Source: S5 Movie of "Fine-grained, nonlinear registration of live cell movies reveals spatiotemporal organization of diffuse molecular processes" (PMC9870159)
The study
The authors computationally warp every frame of a live-cell movie onto one reference frame, so the cell outline stays fixed and signals can be followed over time at each location. They apply this to diffuse proteins such as Profilin, which binds monomeric Actin.

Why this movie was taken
To compare two Profilins in the same cell. A human U2OS cell lacking its own Profilin expresses, at low levels, wild-type EGFP-Profilin and the red-tagged R88E mutant (mApple in the text, mCherry in the caption), which cannot bind Actin, plus SNAP-Actin. Blurred Actin images guided the warping. Left: wild type; right: R88E. Colours show computed local coherence, not brightness: how similarly the signal fluctuates among neighbouring pixels (3x3) over a moving window of 25 time points (250 s). No colour key is shown; warm colours probably mean higher coherence. Spinning-disk confocal, one image per 10 s; no clock or scale bar.

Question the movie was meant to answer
How is local coherence distributed across the cell and over time for each Profilin, and do the two maps look alike or different?

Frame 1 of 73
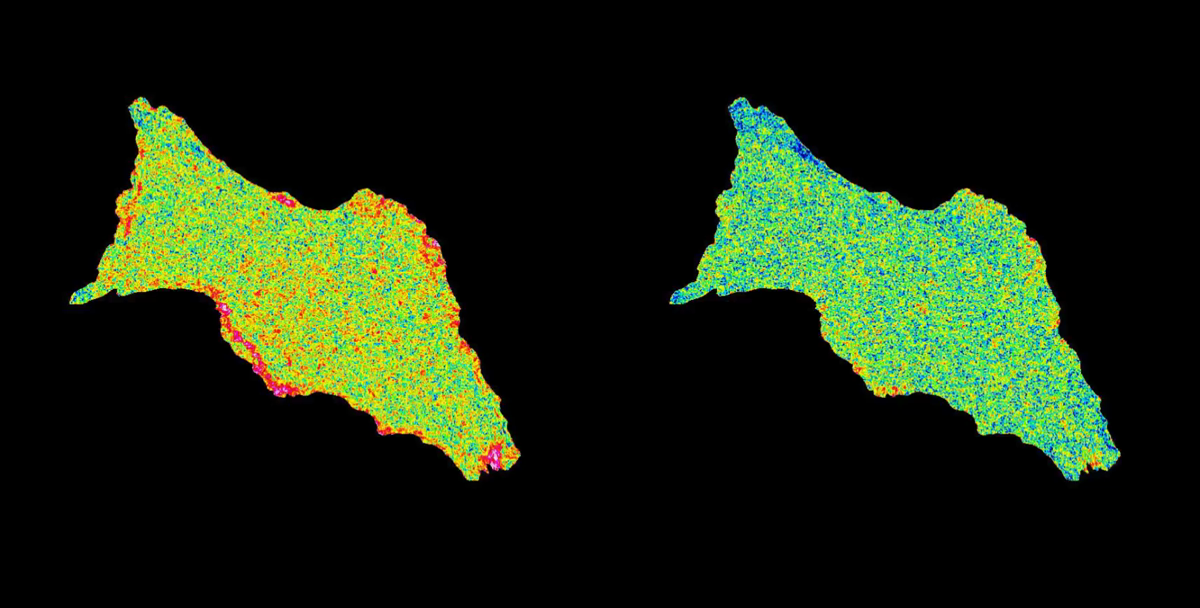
Profilin is a small, fast-diffusing protein that binds Actin monomers, promotes their exchange of ADP for ATP and, through proline-rich partners such as formins and Ena/VASP, helps deliver them to growing filament ends. This U2OS cell lacks its own Profilin and carries wild-type and R88E versions together, so both experience the same cell shape, thickness and edge movements, and the main designed difference is Actin binding. Diffusion should mix free Profilin across a 3x3 neighbourhood well within the 10 s between images, so coherence probably reports shared, slower changes in local Profilin abundance, such as recruitment or release, or changes in cell thickness. The outline is held fixed by warping, so its stillness says nothing about motility.

In this first map, wild-type Profilin fluctuates most coherently in discrete stretches of the cell margin, especially along one bulging flank, parts of the opposite flank and one tapered tip, with moderate, grainy coherence through the interior. R88E appears less coherent almost everywhere, yet has weaker patches at several of the same edge sites. This fits Actin binding strengthening coordinated Profilin dynamics, but a noisier red channel could also lower coherence, and shared edge patches could reflect thickness changes or imperfect warping. In the study's companion Profilin movie (S4) the windows are centred on each image and cut short at the ends; if so here, this map pools only about 13 images, which coarsens its grain.

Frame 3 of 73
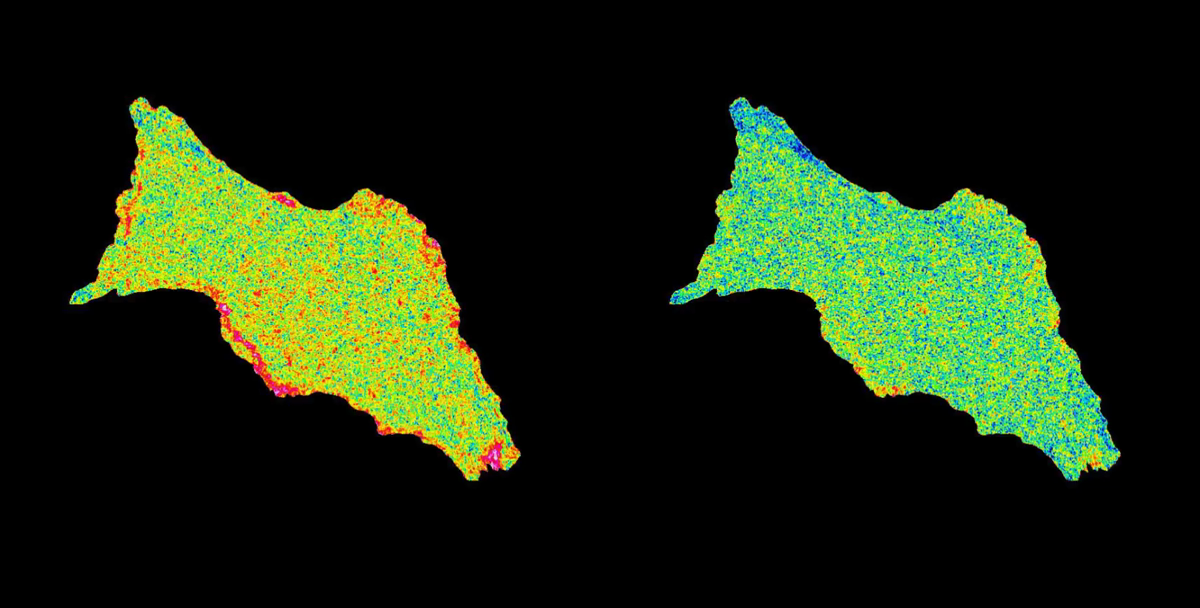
Neither Profilin visibly reorganises its coordinated fluctuations over these two steps, about 20 s if successive maps are one image apart. Wild-type Profilin keeps its strongest coherence along the bulging flank, in patches on the opposite flank and at the tapered tip, while R88E stays lower overall, with weak patches on the same bulge and tip. Only the fine interior grain shifts, in both proteins, by no more than frame-to-frame flicker.

This steadiness says little yet about how long the edge sites last. If windows are centred and still filling, this map contains every time point of the first plus two new ones, so even a brief burst of Profilin recruitment or a passing protrusion would linger in the maps for minutes. Whether the margin holds lasting zones of Profilin activity can be judged only once the windows no longer overlap, about 25 maps on.

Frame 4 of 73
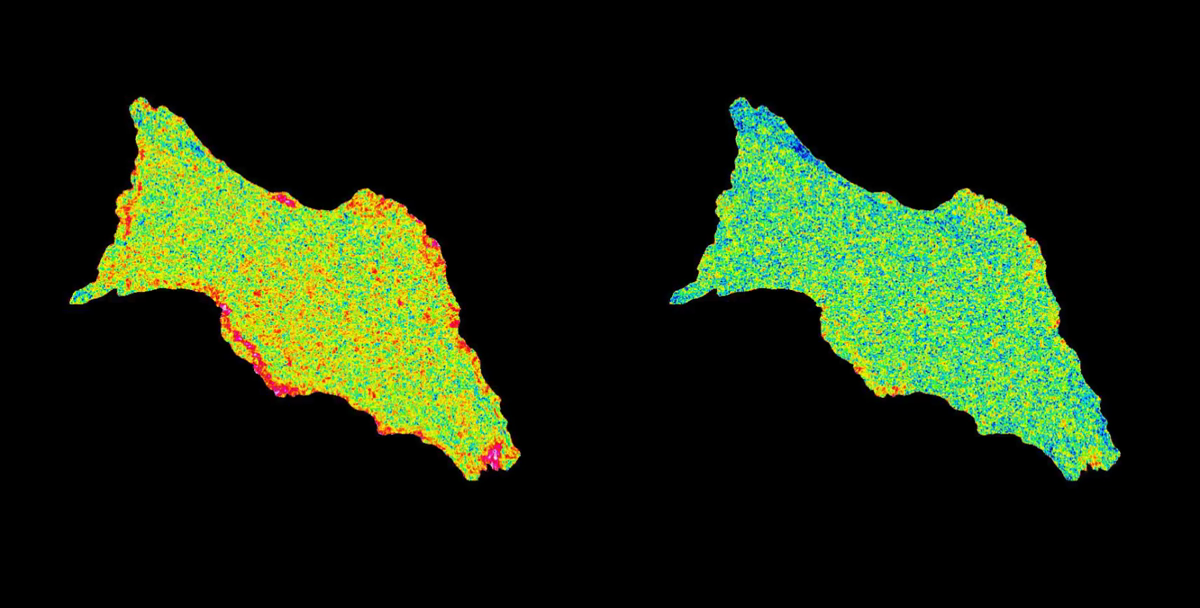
Neither Profilin changed its pattern of coordinated fluctuation over this single step, as expected if the window has gained one time point and lost none. Wild-type Profilin still fluctuates most coherently along the bulging flank, in patches on the opposite flank and at the tapered tip.

R88E keeps its weaker patches along the same bulge, and a small cluster deep in the cell body also holds its place while the surrounding grain flickers. That cluster spans several pixels, so it is probably more than single-pixel noise. Because R88E is deficient in binding Actin monomers (PMC9249392), this local coherence should not come from its own direct Actin binding. It could reflect a local change in cell thickness, a passing organelle that excludes cytosol, or binding to proline-rich partners, if the mutant retains that interaction as expected. One step cannot separate these.

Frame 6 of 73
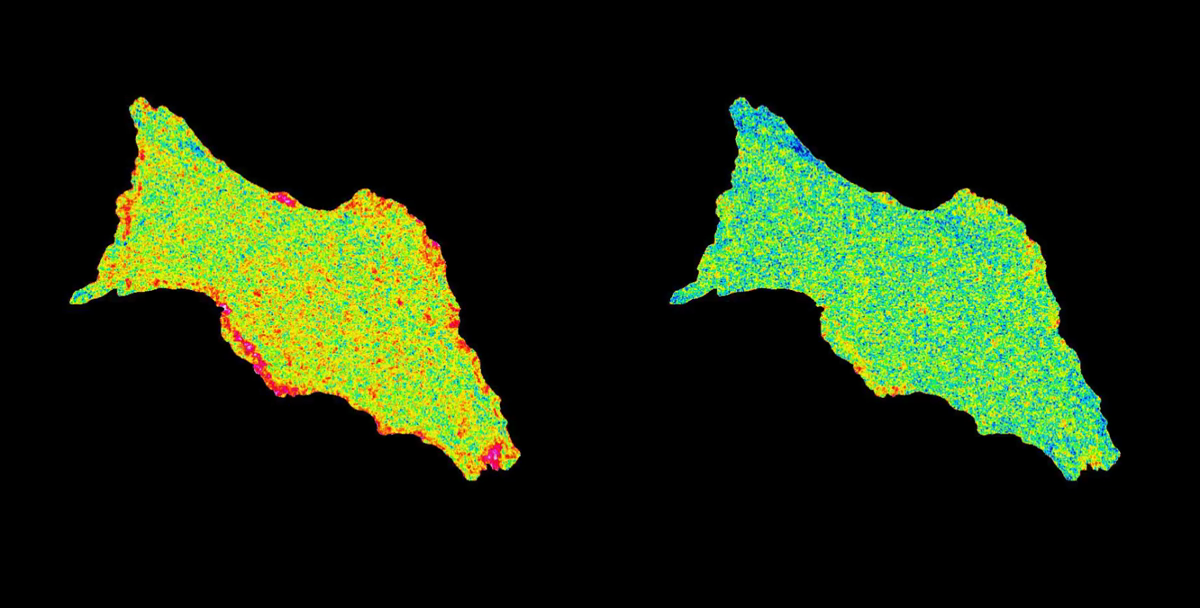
Both Profilins may be starting to fluctuate slightly more in step along the bulging flank, while the rest of the cell keeps its earlier pattern. Wild-type Profilin's strongest patches midway along this margin look a little broader, and R88E shows a more continuous band of moderate coherence just inside the same stretch. The change is small and needs confirming in later maps.

If real, it probably comes from the two newest time points, because the window is still filling and should have lost none. That would need a fairly large shared rise or fall in local signal. A response in both proteins at one site cannot depend solely on Profilin's own Actin binding. A local change in cell thickness as the edge moves, or residual warping error, would affect both; recruitment by proline-rich partners could too, if R88E still binds them. R88E's small cluster deep in the cell body also persists, but the overlapping windows favour that.

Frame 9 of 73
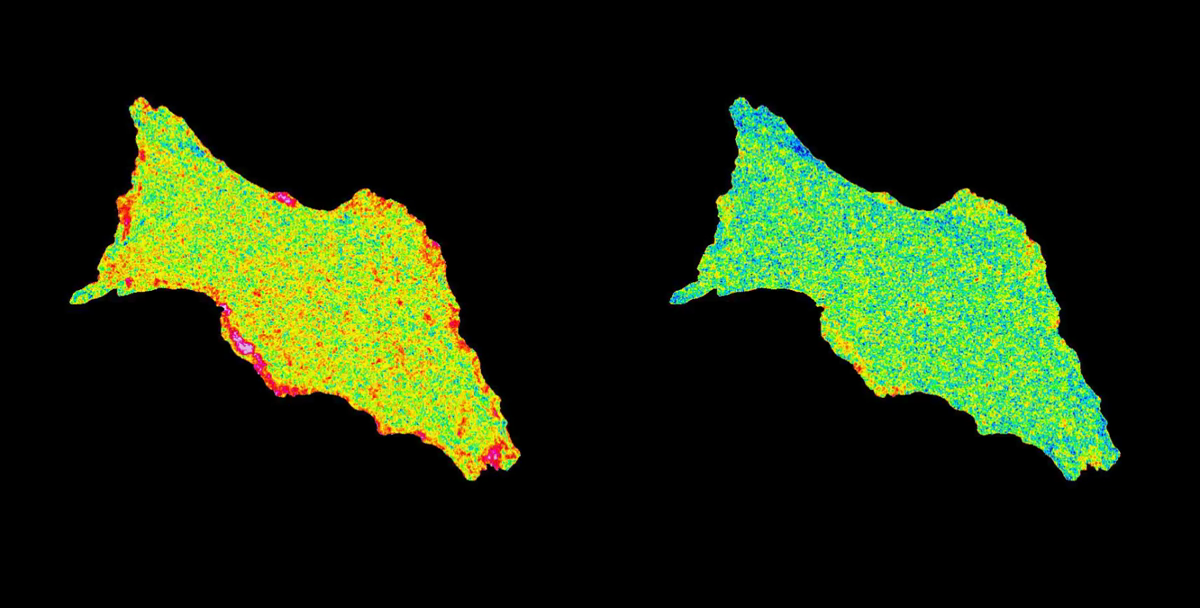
Wild-type Profilin is fluctuating increasingly in step midway along the bulging flank, which supports the tentative rise in the last note. Separate strong patches there merge step by step into a continuous strip whose core reaches what is probably the top of the scale. A patch on the margin between the two pointed corners at the broad end of the cell also strengthens, as does the main patch on the opposite flank, while the tapered tip holds steady.

R88E rises only modestly in the same part of the bulge, where its band just inside the edge becomes clearer, and slightly at the broad-end margin and the opposite-flank patch. A gradual build-up as each new time point joins a filling window suggests a sustained local rise or fall in Profilin signal, such as from a ruffle or protrusion changing thickness. The shared sites favour such a common cause, and Actin binding may add to the wild-type response. However, noisier R88E signal could also mute an equal change, and coherence does not show whether Profilin accumulates or leaves.

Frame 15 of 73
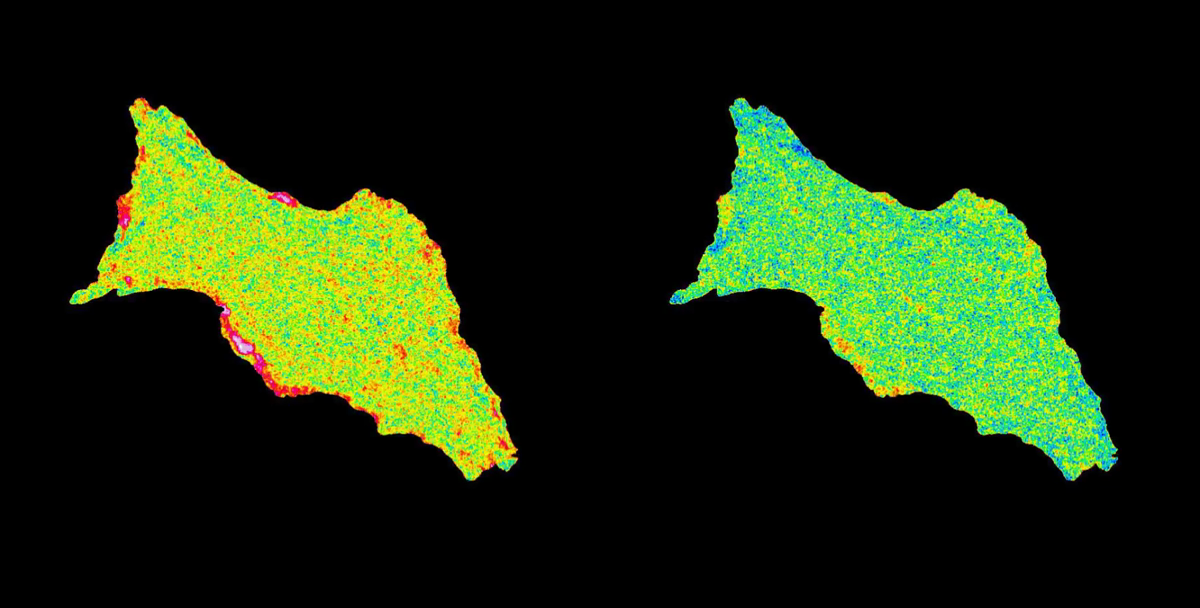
Both Profilins stop fluctuating in step at the tapered tip, while the bulging flank stays highly coordinated. Wild-type Profilin's tip patch drops sharply over three or four maps soon after the interval begins and then stays in small remnants; R88E's weaker tip patch fades too. The window should still have been filling then, with almost nothing leaving it, so newly arriving, less coordinated fluctuations probably diluted the earlier ones, and this site now looks transient. Its loss in both proteins favours a shared cause, such as a passing change in tip thickness or shape. The supposedly fixed outline also shifts here, opening a notch at the tip, which qualifies my first note and makes warping or mask error a real alternative.

Wild-type Profilin keeps its near-maximal strip on the bulge and strengthens at the broad-end margin, where R88E's patch also becomes clearer. The interior grain only flickers, apart from a small wild-type streak toward the tapered end that shrinks to a remnant.

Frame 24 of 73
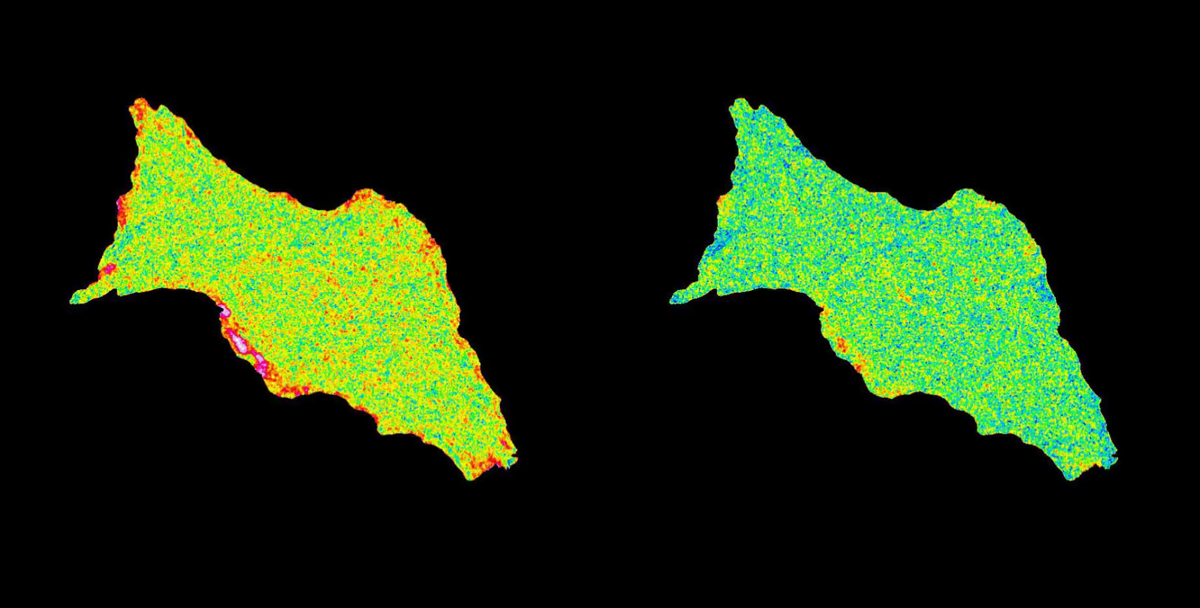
The margin now separates into a lasting site of coordinated Profilin fluctuation and shorter-lived ones. Wild-type Profilin keeps near-maximal coherence midway along the bulging flank, although this map should share only about two of its 25 time points with the first. That site therefore probably reflects sustained or repeated activity, such as continued ruffling, rather than one lingering burst. R88E also keeps its weaker band there, while both proteins weaken toward the bulge's far corner.

At the broad end, both Profilins become steadily more coherent at the far corner, which began as one of R88E's least coherent zones, and wild-type Profilin gains a compact patch beside the narrow projection. On the opposite flank, wild-type Profilin's strongest patch collapses within about four maps, and R88E's faint counterpart fades too, so a brief shared change has probably left the window. Meanwhile, wild-type coherence strengthens on the neighbouring shoulder and returns along part of the tapered tip, with little clear R88E response. This could mean Actin-dependent recruitment, or R88E changes lost in noise. The wild-type streak inside the tapered end dissolves, so it was transient. Edge thickness and warping errors remain alternatives.

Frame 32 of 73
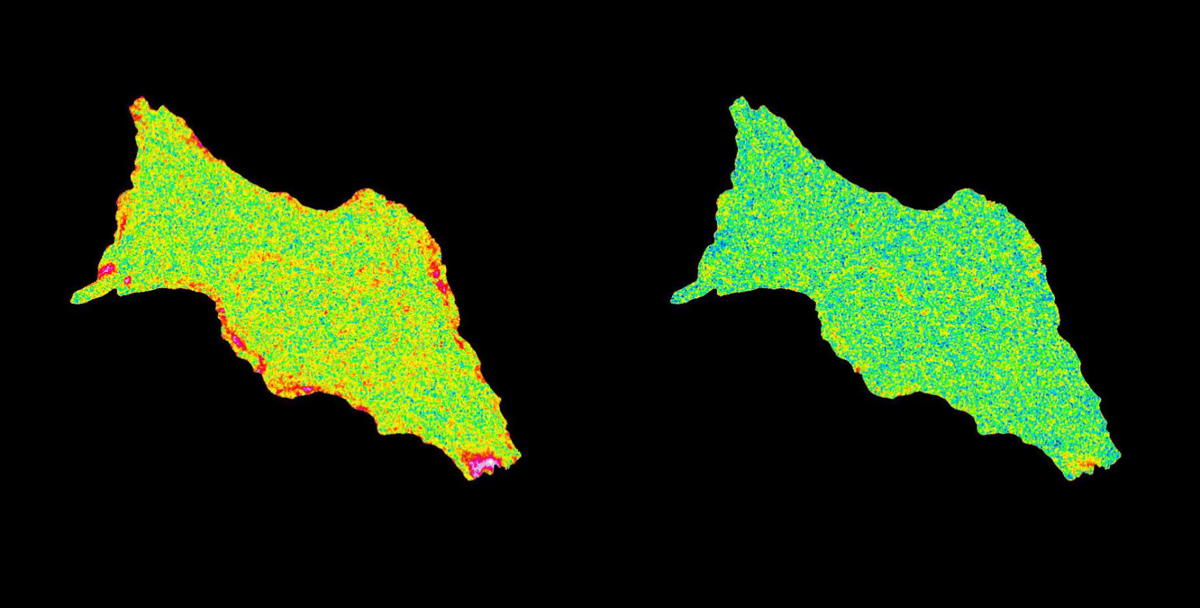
Coordinated Profilin fluctuation falls on the bulging flank as it rises at the tapered tip. Wild-type Profilin's near-maximal strip on the bulge shrinks step by step into small remnants, and R88E's band there almost disappears, so the site I called lasting is long-lived but finite. At the tip, wild-type coherence climbs over a few maps to near the top of the scale, and R88E now rises too. This weakens my suggestion of a mainly Actin-dependent response there. With its earlier loss, the tip's return suggests repeated activity, probably protrusion or retraction changing thickness, although the outline shifts slightly here again, so warping error remains possible. The wild-type patch beside the narrow projection also reaches near the top of the scale, with little R88E response.

The opposite flank differs: wild-type Profilin strengthens below the shoulder without a clear R88E counterpart, so Actin binding may contribute, or noise may hide the mutant's response. A faint wild-type arc also becomes clear in the cell body, and R88E shows a fainter, broken arc running roughly parallel to it. In the study's companion movie (S4) similar arcs trace the border of a Profilin-poor nucleus, so this is probably the nuclear border shifting within the warped outline, though nothing here labels the nucleus.

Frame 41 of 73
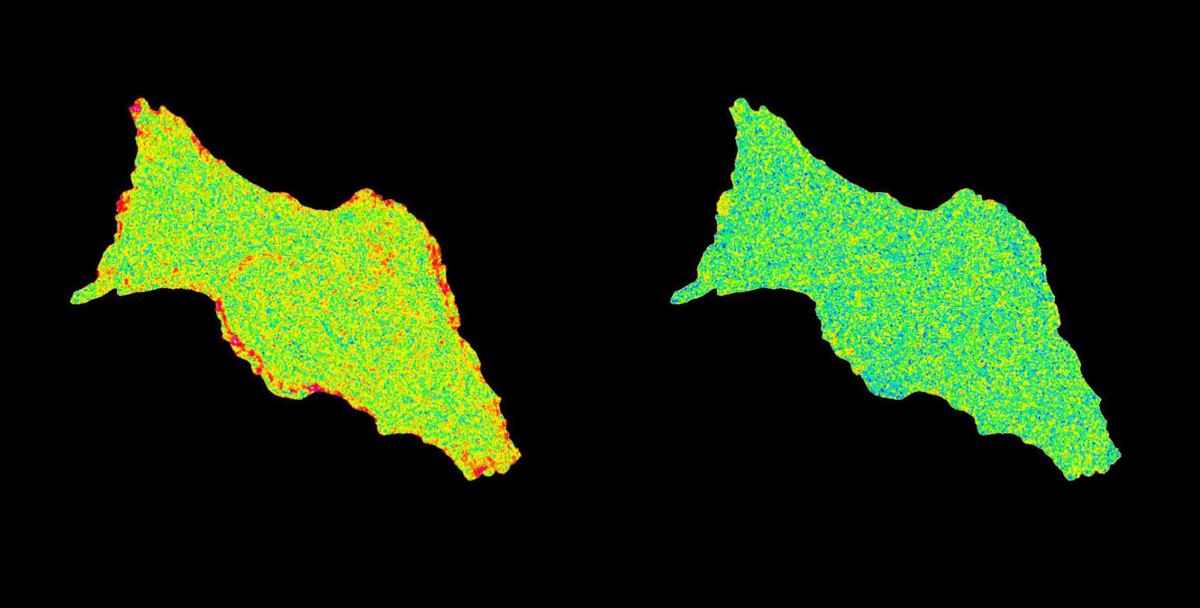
Coordinated Profilin fluctuation at the tapered tip proves short-lived again. Wild-type Profilin's near-maximal patch shrinks over several maps to a small remnant, and R88E's weaker patch fades with it. This second loss supports episodic edge activity, such as protrusion and retraction changing thickness, though repeated warping errors could mimic it.

At the broad end, wild-type coherence fades beside the narrow projection, while part of the margin between the two corners strengthens in both proteins. Late in the interval both also begin a small rise at the far corner. Both proteins lose coherence in the lowest lobe of the bulge, R88E most strongly, falling below its interior level there. Wild-type Profilin keeps a patchy strip on the rest of that edge and below the opposite shoulder, without equal R88E signal. Actin binding may sustain these wild-type sites, or noise may hide the mutant's response. R88E's small interior cluster and its faint arc fade, whereas the wild-type arc persists, which makes it a stable feature of the cell rather than random grain.

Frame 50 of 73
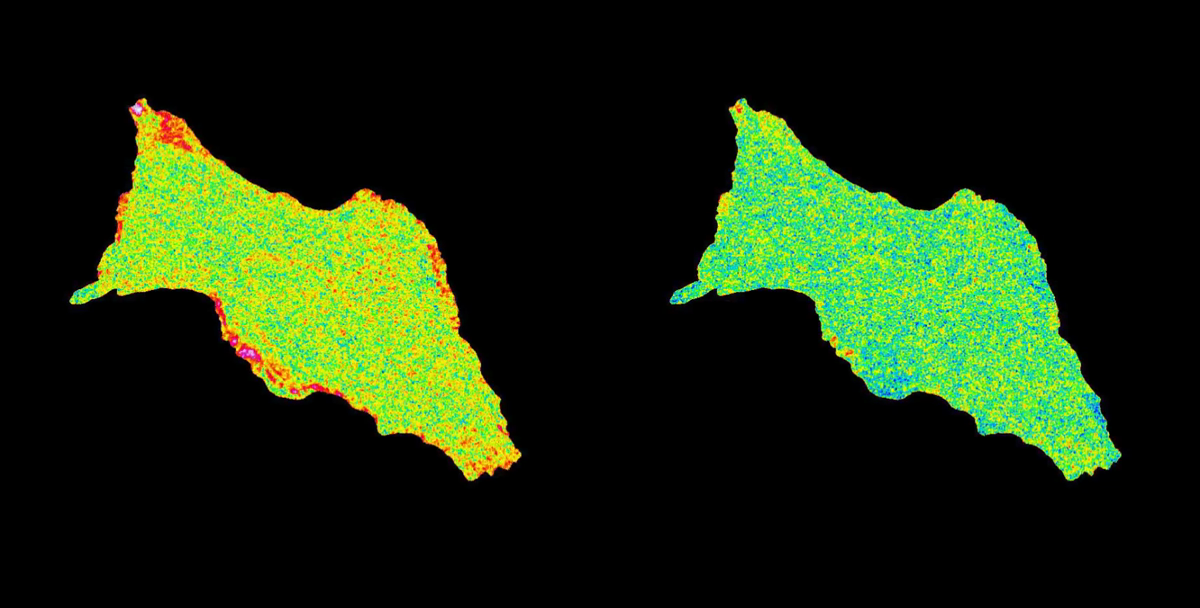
Both Profilins now fluctuate in step at two sites, the far corner of the broad end and the middle of the bulging flank. At that corner's rim both rise by a similar step, wild-type Profilin to what is probably the top of the scale. Late in the interval a broad coherent patch builds just inside it in wild type, while R88E rises there by about half as much. The inner patch extends well beyond the rim, so an edge-tracking error alone explains it poorly; a ruffle or spreading lamella is a plausible source, and the shared response means it cannot depend only on Profilin's own Actin binding.

On the bulge, wild-type coherence intensifies and spreads inward while R88E gains small spots at the same margin. Toward the lowest lobe the two diverge: wild-type Profilin rises slightly where R88E's low-coherence zone enlarges. Actin binding could sustain the wild-type signal there, or thinning could leave R88E too dim to rise above noise. The wild-type arc in the cell body is paler but still traceable, as expected if it follows a lasting structure such as the nuclear border.

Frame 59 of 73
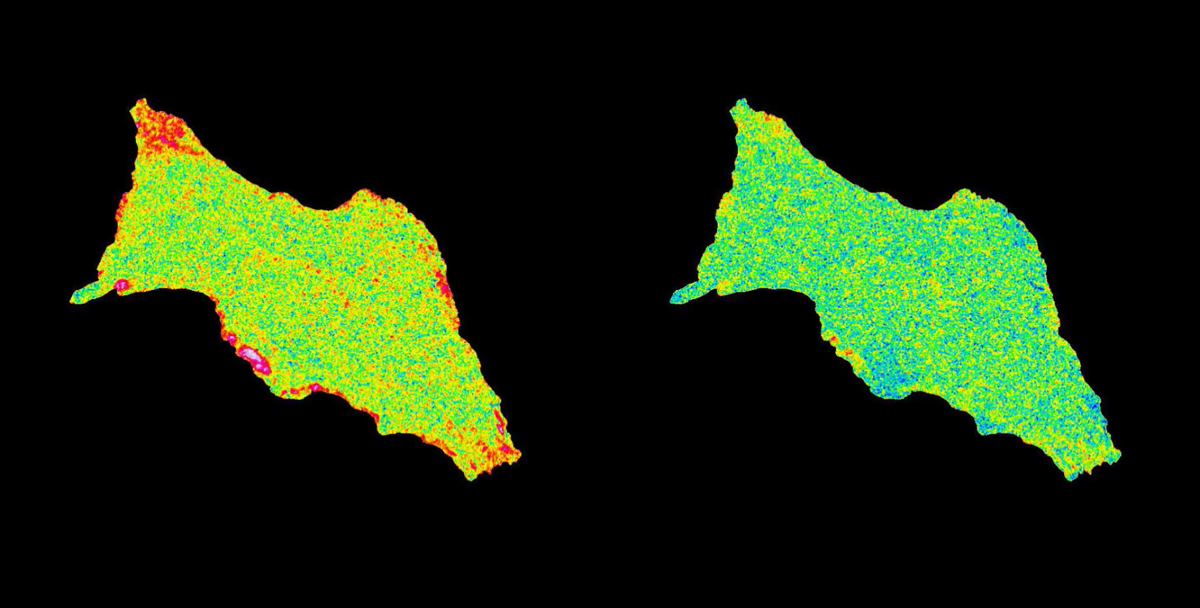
Wild-type Profilin's coordinated fluctuations spread through the lamella inside the broad end's far corner, while the corner's extreme rim loses coherence in both proteins. The inner patch expands gradually as the rim spot fades over a few maps, so the two probably have different timing. A ruffle travelling rearward could cause this, as could separate events. R88E forms a dimmer patch in the same place, its rise roughly half as large and with similar timing, so a change common to both proteins is probably involved; Actin binding or mutant-channel noise could explain the difference in size.

On the bulging flank, wild-type activity condenses into an intense core as its inward extension toward the lowest lobe fades, so that spread was transient. R88E keeps small spots at this margin and low coherence across the lobe.

New wild-type sites build at the base of the narrow projection, at one corner of the tapered tip and along the side beside it. R88E rises clearly at the base and at the tip's corner but stays low along the tip's side, so a shared thickness change could account for the first two, yet fits the side poorly unless noise masks the mutant.

